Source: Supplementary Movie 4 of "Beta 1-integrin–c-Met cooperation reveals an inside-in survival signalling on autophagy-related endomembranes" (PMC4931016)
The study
The authors ask how the receptor tyrosine kinase c-Met and the adhesion receptor β1-integrin affect each other's location and signalling, using several cultured cell lines.

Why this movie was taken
It is part of the basic description of one of the cell models, "c-Met-GFP cells". These are human T-REx-293 (HEK-293) cells stably carrying c-Met-GFP under a tetracycline-inducible promoter; the expressed c-Met-GFP is constitutively phosphorylated. Cells were cultured on plastic and tetracycline (0.1 μg/ml) was added to switch on expression. Single panel, phase contrast, grey scale; no fluorescent marker is shown here (the caption assigns the GFP channel to Supplementary Movie 3). The caption says one picture every 10 min for 16 h, but the file has about 282 frames, more than that would give, so the real interval or total length is unsure. No clock or scale bar is visible in the two frames checked, and the magnification is uncertain.

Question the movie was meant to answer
What happens to the appearance, arrangement and behaviour of the cells over the hours after tetracycline is added?

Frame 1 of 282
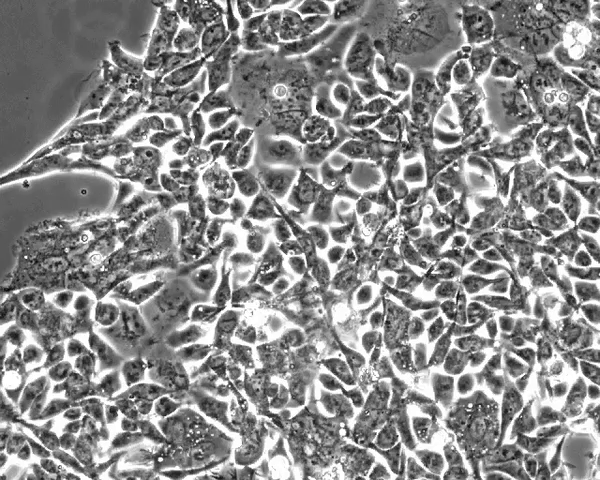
These are human embryonic kidney cells in which a tetracycline-sensitive repressor normally holds the c-Met-GFP gene silent. Tetracycline pulls the repressor off the promoter, and the receptor is then made over hours and sent to the membrane. In other cells c-Met usually waits for its ligand, HGF, but crowded receptors can pair and phosphorylate each other without it, probably why this c-Met-GFP is constitutively active. Active c-Met signals through Ras-MAPK, PI3K and Rac, which can loosen cell-cell contacts, extend lamellipodia and remodel integrin adhesions. The movie asks whether switching it on changes how these cells hold together, spread and move.

For now the cells form a crowded, cohesive sheet. Most are small and polygonal or spindle-shaped, and their bright phase halos show they stand thick, with narrow gaps between neighbours. Scattered among them are very broad, thin, granular cells or fused-looking patches, pressed flat on the plastic. At the open border, cells stretch along a smooth concave edge into a long strand, suggesting contractile tension, while a flat patch below has a ragged, probably protrusive margin. A few bright, round cells could be dividing or dying. The GFP movie of this same field shows no cell above background yet, so visible leaky c-Met-GFP does not explain the flat cells; ordinary HEK variability is more likely.

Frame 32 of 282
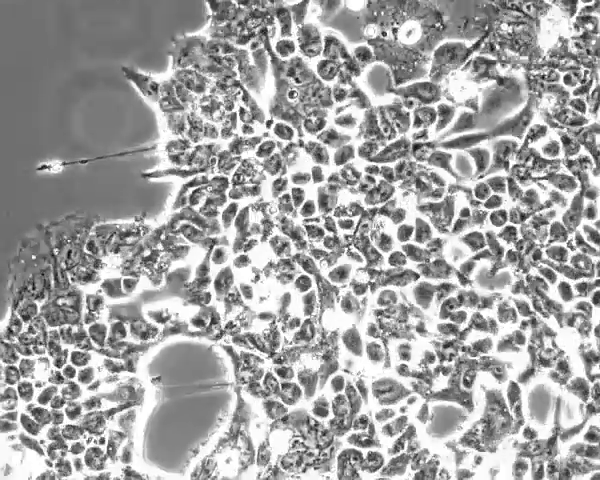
The sheet is pulling itself together rather than scattering: its cells hold on to one another while their grip on the plastic gives way. At the open border, the long strand had already drawn out into a thin tether with a bright tip by frame 10, probably a cell remnant still stuck down, and the edge keeps retreating behind it. Inside the sheet, a small gap opened beside a broad flat cell and widened quickly. It then broke through into the area that cell had occupied, and only a thin strand now spans the opening. The smooth, rounded rim suggests actomyosin tension carried across cell-cell junctions. Another gap opened earlier and then narrowed, so cells can also move back in.

Many cells now look smaller and rounder, while the ragged flat patch at the border stays anchored. In the GFP movie of this field, c-Met-GFP becomes just visible over the sheet at about frames 18-25 and is still faint. The border was therefore retracting before the receptor could be seen, so c-Met cannot simply be credited with starting it, although undetectably low levels are possible. HEK 293 cells are only semi-adherent (PMC9269970), and handling or crowding could also loosen them. Without an uninduced control, the movie cannot separate these.

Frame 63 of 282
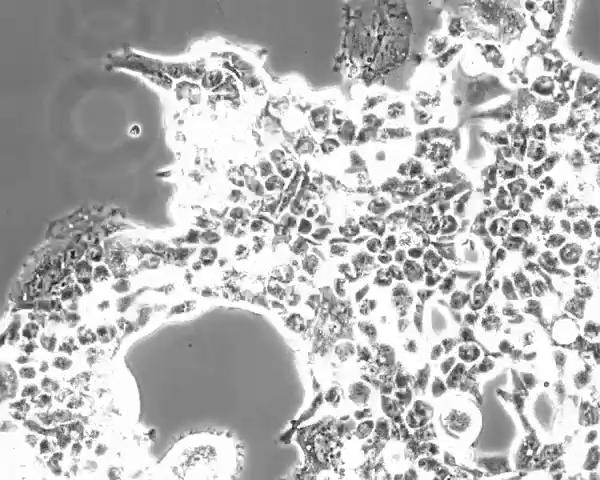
The sheet is tearing into thick, contracted strands and clumps: junctions mostly hold, while adhesion to the plastic fails at one site after another. Early on, the border tether lets go of the plastic within a single frame interval, and a bright rounded body appears at the sheet's edge, as if the stretched strand had recoiled into a ball; a small remnant stays on the plastic. The strand across the large gap is lost soon after. The gap then widens into a smooth, rounded opening, and a cell bridge at its lower side breaks and rounds into a bright mound within about three frames. Such fast recoil shows that the links were carrying tension. Later the upper edge lets go and withdraws, stretching a peak of cells that soon gives way. Retraction is not uniform, since the gap in the upper right narrows as cells close in.

Cells are probably heaping up as they lose spread area, because actomyosin pull exceeds integrin grip, although spreading glare exaggerates this. In the GFP movie of this field, c-Met-GFP rises steadily in the thick cells through this interval, so receptor and retraction now increase together. The flat, granular patches resist and show little GFP, partly perhaps because they are thin: one now stands alone on bare plastic where its neighbours pulled away, and the border patch holds but has compacted. This is not classic c-Met scattering into single cells, and the coincidence does not prove that c-Met drives it.

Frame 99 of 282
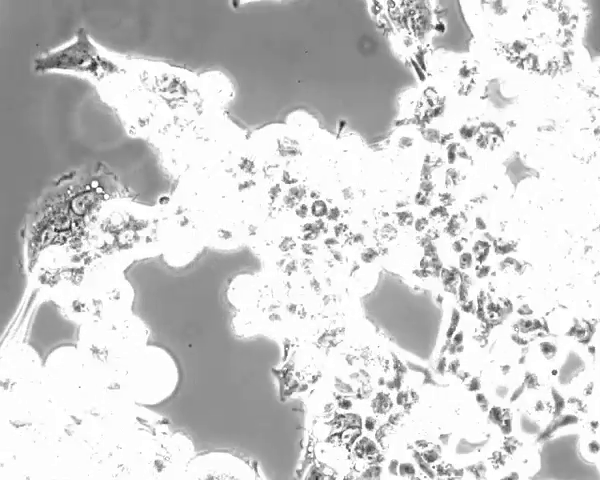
The sheet is rounding up into thick cords and mounds, as cells trade contact with plastic for contact with each other. Their halos have become so bright that most outlines in the middle are lost, so shrinkage of the flat cobblestone, overlap and death cannot be judged there; the smooth lobes along the edges could be single swollen round cells or small clusters. The moving edges are clearer. The large gap extends upward abruptly when its taut upper rim snaps, and later downward, and a new gap to its right has opened with taut sides. Threads now bridge the border patch and the retreating mound below it.

Adhesion is not simply failing, though. At the upper-left corner, a pointed cell advances steadily onto bare plastic, by about four small-cell diameters, fans out its front and draws a cord behind it, like a leader cell, probably using Rac-driven protrusion and fresh integrin contacts. The flat island that stood alone has slid sideways, sent out a strand and rejoined the sheet. In the GFP movie of this field, c-Met-GFP keeps rising in the cord and thick cells, yet the leader's flat front shows hardly any. Thinness lowers its signal, but nothing shows that high c-Met drives this protrusion.

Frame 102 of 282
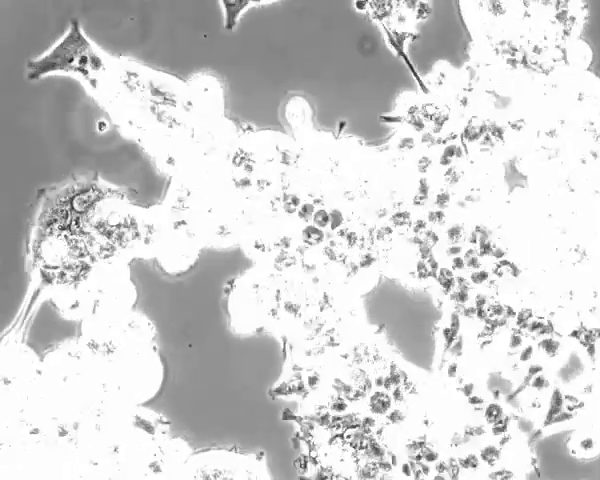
The same tension is now thinning the remaining links while the leader cell keeps gaining ground. Near the upper right, the flat granular island backs away from the main sheet with the clump it joined, and its short, thick neck is steadily drawn into one long, straight tether. The link has not broken, so its adhesions still carry the load, probably along bundled actin. This formerly well-anchored island is thus being dragged off its place, while the border patch keeps a ragged, flat margin that is only slightly narrower.

The leader cell pushes on, its front wider and its sides concave between anchored points. A second pointed cell dips in from the top edge, but a similar tip there came and went earlier, so it may be a pulled anchor as much as a protrusion. On the sheet's upper margin, a bump first broadens, then pops out as a rounded body on a narrow neck. It could be a rounding or expelled cell, or a large bleb; division is not visible. The small body beside the leader's cord is not newly shed: it is the remnant left on the plastic when the border tether snapped, which the bulging cord has just reached and shifted along.

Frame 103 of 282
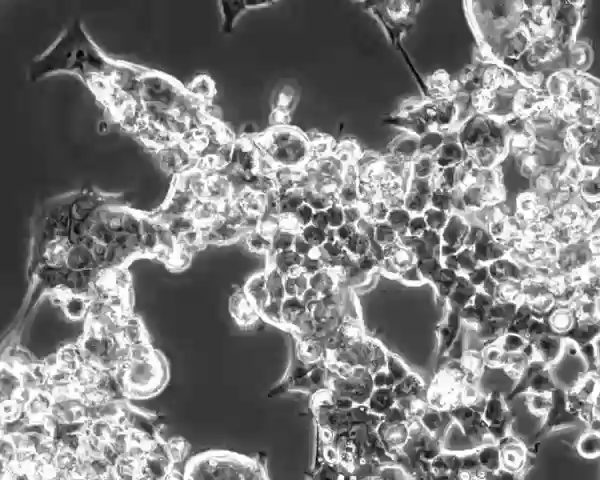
The cells themselves have barely moved. The leader cell, the long tether and the main gaps hold their places, so the tension and anchorage described before continue. The abrupt change is a drop in image brightness, with no matching jump in the GFP movie, and it shows individual cells again through what had been saturated halo.

The tissue underneath is far from uniform. A broad cobblestone of flat, closely joined polygonal cells still runs through the middle and lower right, while rounded, refractile cells are heaped along the cords and in the lower left. Anchorage is therefore being lost first at the edges and gap margins, while much of the interior still holds its flat, junction-linked arrangement. Several of the edge lobes prove to be single round cells or small clusters.

Smooth-rimmed domes can now be seen at the upper margin and upper right. They could be swollen or lifted parts of the sheet, but phase contrast cannot show whether they contain fluid. The body on the neck now looks like two stacked rounded parts, either loosely held cells or blebs.

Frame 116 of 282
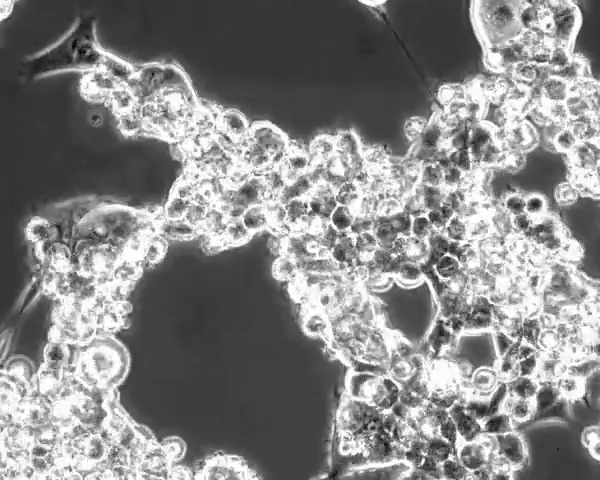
The sheet keeps contracting, and it gives way in steps as single anchors release. On the far side of the large gap, a pointed cell pins the margin until about midway through the interval. Once it lets go, the edge springs back within about a frame and the bulging lobe above it folds into a straighter border. Stored actomyosin tension probably drives this recoil once integrin contacts fail. Cobblestone cells there become round and refractile, and the share of plastic the cells cover falls from about 73 to 66%, so the middle of the sheet is now losing spread area too. Gaps on the right widen and a small taut-sided one opens, while the neighbouring gap shrinks as cells crowd in.

The leader cell holds its fan-shaped front, but its cord has thinned and its advance has almost stopped. The second pointed cell thinned to a thread and withdrew, so it was no lasting protrusion. The long tether survives, thinner, as its clump recedes. On the border patch, thick cells and a smooth dome cover more of the flat area. Viability remains unclear.

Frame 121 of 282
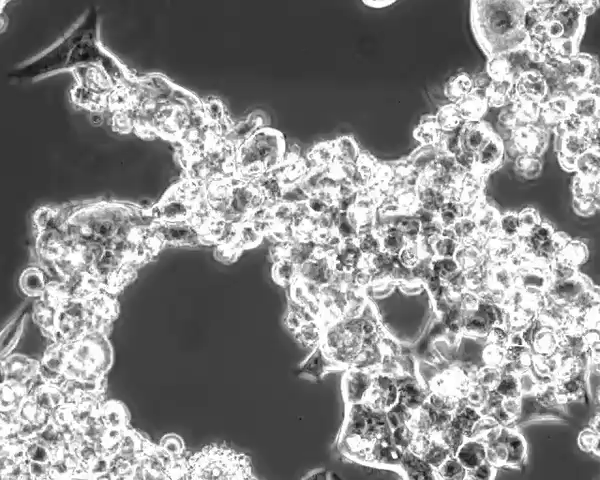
The sheet goes on losing its outer anchors, but cells also push into bare spaces. The long tether fails right at the start, leaving only a short stub that shrinks back to the sheet. Its clump barely recoils, so by then the link was probably a thin fibre carrying little load. At the lower border, the pointed anchor beside the large gap also lets go late in the interval, and that margin pulls up into a smooth, bowed edge.

Protrusion persists in a few cells. The leader cell drives its two thin corners farther apart, with taut concave sides between them, which suggests strong local adhesion. Fine, pointed processes also spread from the sheet into the large gap.

The small taut-sided gap narrows as round cells encroach from the right and below and thin cells begin to span it, but it stays open. Some mid-sheet cobblestone cells look rounder, though growing halo hides many outlines and most still sit in place. On the upper margin, an elongated body pops out and then shortens again, which fits a bleb or a loosely held cell.

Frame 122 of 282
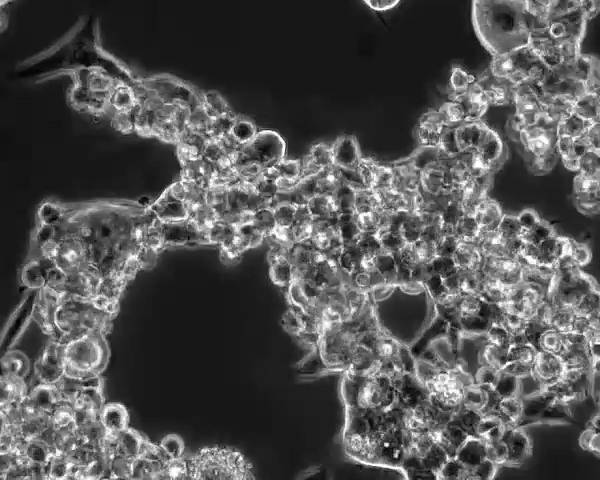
The sheet keeps the same mechanical layout. The leader cell still spans its two anchored corners, the large gap keeps its rounded rim, and the open borders hold, so junctional cohesion and the remaining adhesions still carry the tension. Brightness and probably focus jump here, making blurred outlines such as the pointed processes in the large gap unreliable as signs of retraction.

With less glare, the middle still shows many closely packed small cells with distinct outlines, so much of the interior keeps its junction-linked arrangement. Thin strands fan across the small central gap, as cells bridge it without closing it.

A few local differences look real. The channel beside the hanging clump in the upper right is clearer and perhaps wider. One round cell on the nearby chain now looks smaller, with a small bud that could be a bleb. On the upper margin, the elongated body has given way to a round one beside the dome, again favouring a bleb or loosely held cell.

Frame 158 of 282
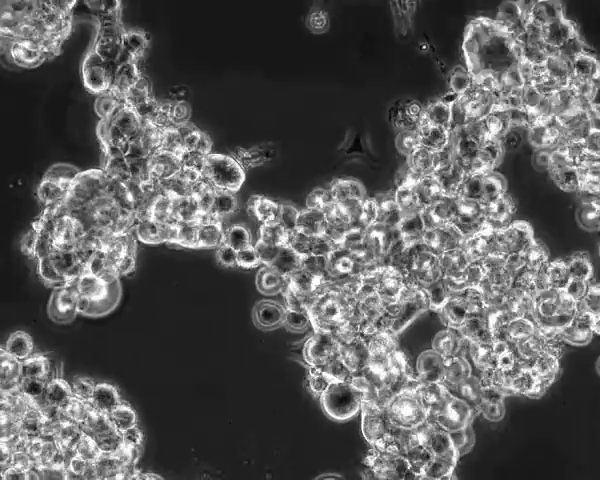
The sheet has moved from tearing to balling up as its last strong anchors fail. First the border patch's lower link to the neighbouring mass thins and parts, and its flat margin arches into a thick, rounded mound. The leader cell then loses its corners one after the other, and its cord shortens and swings upward, so its adhesion was only temporary. Later the bridge from this left-hand clump to the main mass necks down to a few round cells. With little adhesion left to oppose it, cell-cell tension probably drives this compaction. The paired central gaps merge, then mostly close.

The upper-right dome swells to a smooth sphere, crumples, reinflates and collapses again. This favours a fluid-filled cyst, or a giant bleb, that leaks and reseals; kidney epithelia can pump fluid into such domes, but stressed cells also swell.

One thin, three-pointed cell now stands alone on plastic, either left behind or having crawled out. Single-cell dispersal remains rare.

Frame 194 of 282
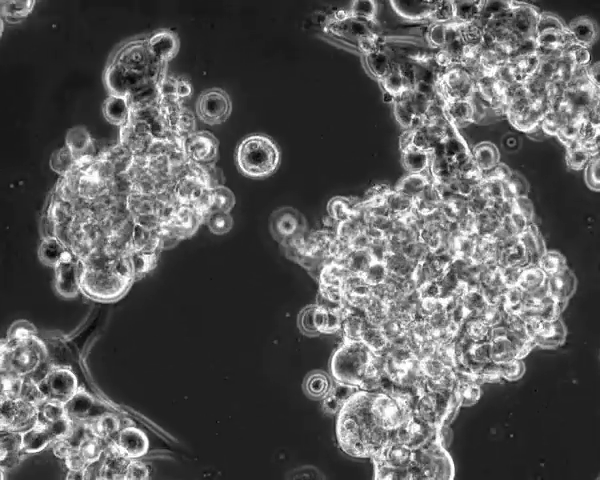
The sheet has become separate aggregates, each rounding toward a ball as cell-cell tension meets less resistance from the plastic. Within a few frames the left clump loses both of its ties: its bridge to the main mass necks down to three small round cells and parts, and at almost the same time its thread to the top-left mass is drawn out and lost. The three cells stay beside the left clump, then join its edge, so they were probably recaptured. The main mass seals its central gap and becomes rounder, while its neck to the upper-right mass thins and straightens under load. In the GFP movie of this field, c-Met-GFP has stopped rising by about frame 175, so aggregation finishes with the receptor near its peak.

Some cells still grip. A thin, branched cell or pair of cells appears at the lower-left mass and lengthens over bare plastic, and another pointed, fibrous margin stretches out near the top of the neck. They may be spreading or left under strain as neighbours withdraw. The lone three-pointed cell rounds up and disappears, weakening the case for dispersal.

The swollen oval body on the left clump becomes spherical and apparently comes free, with granular material inside. It could be a swollen cell, giant bleb or cyst; viability remains unknown.

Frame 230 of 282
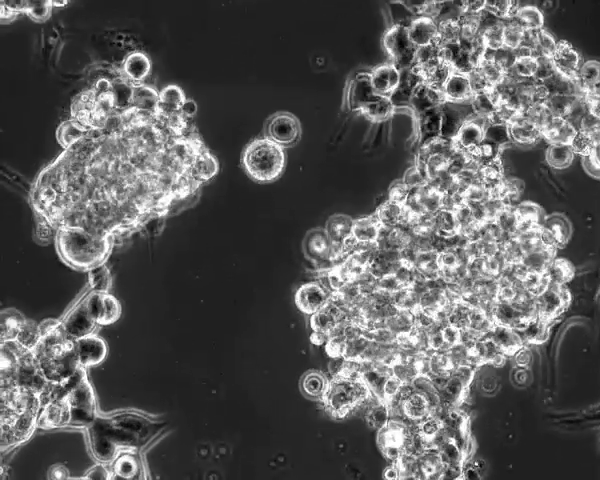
The aggregates keep tightening, but they are also being pulled together along the few cells that still grip. The left clump loses its stalk: the flat cell there thins and draws in, leaving faint residue on the plastic. Its body turns smooth-edged and individual outlines blur, resembling the compaction of other epithelial spheroids, probably through stronger junctions and shared cortical tension.

The branched cell from the lower-left mass reaches this clump's underside and holds. Rounder cells then appear along the strand, making a cell bridge, so it supports reconnection as well as strain. To the right, the neck shortens as round cells from the main mass fill it, drawing the two masses together. A side branch retracts, trailing fine fibres that suggest adhesions left stuck down.

The left clump's dome crumples and refills, while the large granular dome below the main mass collapses. Both fit leaky, fluid-filled bodies, but a vesicle-filled round body on the left clump could be a dying cell.

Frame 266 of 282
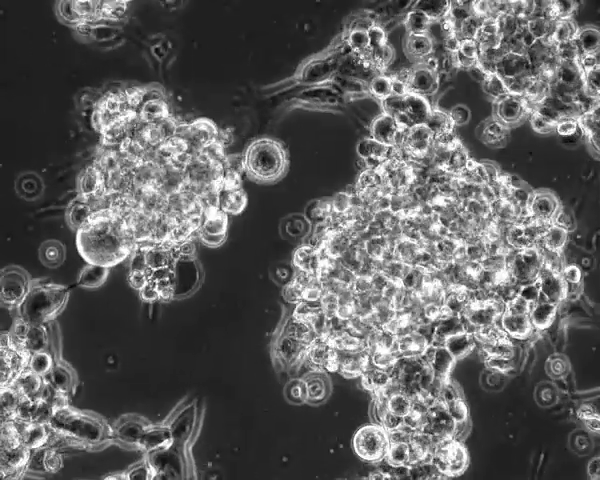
The aggregates stay cohesive, but a few border cells regain traction and crawl out together. Beside the neck, the side branch first rounds up, then thin processes reach over bare plastic and several spindle-shaped cells follow, forming a broad, pointed fan toward the left clump. Because it grows from a retracted edge, this looks like active protrusion with new integrin adhesion, not just strain. In the GFP movie of this field, the fan shows hardly any c-Met-GFP beside the bright masses. Its cells are thin, but high receptor levels are clearly not needed for this crawling.

The neck thickens as cells fill it, then narrows again on its right side, so the two masses have not fused. The left clump becomes rounder, trailing fibres on its left, and individual round cells stand out again, so the compaction I described was not stable. Its bridge to the lower-left mass is drawn out to a thread between spindle-shaped cells but still holds.

Beneath this clump, a persistent cluster of small spheres emerges, later with a clear dome beside it. It could be blebbing, dying cells. More round bodies also lie loose around the masses; viability is unproven.

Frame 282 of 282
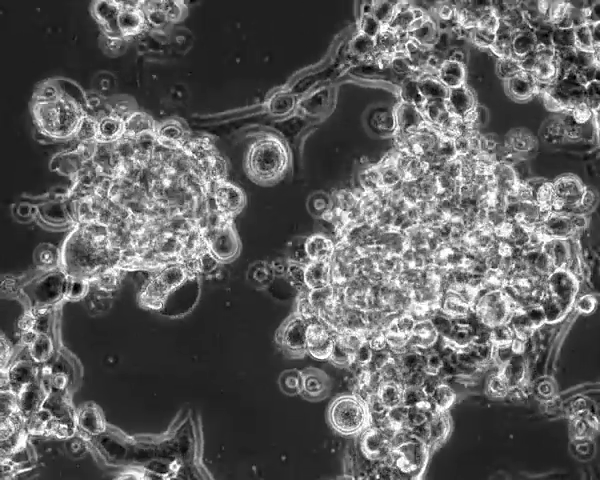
The aggregates stay cohesive to the end, and their border cells are linking them rather than dispersing. The fan beside the neck narrows into a chain of spindle-shaped cells, whose long process now appears to reach the left clump's upper edge, although firm contact is uncertain. A second arm arches back to the neck, so new adhesions probably support both crawling and pulling. The left clump's bridge to the lower-left mass does not break: its thread shortens early and cells close up along it. The lower-left mass keeps smooth, concave borders between anchored points, consistent with sustained contractile tension.

The left clump's lower dome loses its sharp spherical outline, while a granular body swells at its upper left. A round cell on the main mass's right edge also turns granular and irregular, possibly dying, and loose round bodies are now scattered around the masses. In the GFP movie of this field, c-Met-GFP is dimming, most in the left clump; bleaching, lost focus or receptor loss could each explain it.

Overall, the movie shows adhesive retraction and aggregation with local protrusion, not widespread single-cell scattering. Without an uninduced control, it cannot assign this to c-Met.

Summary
Tetracycline lifts repression of the c-Met-GFP gene, and the active receptor can alter contractility, protrusion and integrin adhesion. What the cells do looks like a contest between cell-cell tension and grip on plastic. Times are uncertain: each is given first assuming 16 h in total, then assuming 10 min per frame. The GFP movie of the same field, which has the same number of frames, adds the receptor's time course.

The cells begin as a crowded, mostly flat sheet with no visible GFP (frame 1), and one border is already retracting by frame 10. c-Met-GFP is just detectable by about frame 25 (1.4 or 4 h) and rises until about frame 175 (10 or 29 h). Over the same period, cell cover falls from about 90% of the field to 60%. By frame 63 (about 3.5 or 10 h), retracting edges and smooth-rimmed gaps have torn the sheet into strands and clumps; links that snap recoil within one to three frames. By frame 121 (about 7 or 20 h), thick cords of refractile, round cells remain around a shrinking cobblestone, while a leader cell holds an anchored front. The last strong anchors then fail, and separate, rounded aggregates form by frame 194 (about 11 or 32 h). To the end (16 or 47 h), aggregates persist while spindle-shaped border cells crawl out and form bridges, and GFP dims. Halo exaggerates the rounding between frames 63 and 102, but the retraction is real.

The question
The cells change from a spread, cobblestone-like sheet into rounded, multilayered aggregates joined by a few elongated cells. They lose spread area and anchorage, yet mostly stay together; lone cells are rare, and the clearest one later rounds up. Frames 1, 121, 194 and 282 show this sequence, and frames 99 and 121 show the leader cell's protrusion. This fits the authors' own caption, that c-Met-GFP cells lose adherence.

The movie answers the descriptive question clearly, but only partly tells us what tetracycline does. Most retraction accompanies rising c-Met-GFP, which makes the receptor a plausible cause. The first retraction, however, precedes visible GFP, and there is no uninduced control or viability marker. HEK 293 cells attach only semi-adherently to uncoated plastic (PMC9269970), so weak attachment, crowding, handling or stress could also contribute.

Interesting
First, domes swell, crumple and refill, especially between frames 122 and 158. They could be leaky, fluid-filled cysts, meaning some cells seal and pump fluid, or giant blebs of injured cells. Several show dim c-Met-GFP, one with a brighter rim, which fits either. I am confident of the cycles, but not of the cause. Confocal imaging with ZO-1, a dye-exclusion test, a death dye and ouabain could separate these.

Second, the cells that grip the plastic show the least c-Met-GFP. The flat border patch, which gives way only between frames 122 and 158, the leader's front and the late fan are all far dimmer than thick cells; in frame 102 the patch has about a fifth of the nearby cobblestone's signal. Low receptor levels may preserve adhesion, but thin cells also give less signal. The other flat island did not resist as long: it slid from about frame 68 and was being dragged away by frame 102. Confidence is high for the dimness and low for its meaning. Confocal c-Met-GFP with a volume dye and paxillin, plus β1-integrin blocking, would test it.

Third, after compaction, border cells form chains between aggregates (frames 230–282). Traction may recover locally, allowing collective crawling, although receding masses could also stretch cells. It coincides with falling GFP, which may be only bleaching or lost focus. I am fairly sure of the outgrowth beside the neck. Traction-force imaging, Rac or c-Met inhibition, tetracycline washout, and uninduced and parental controls would test its drivers.

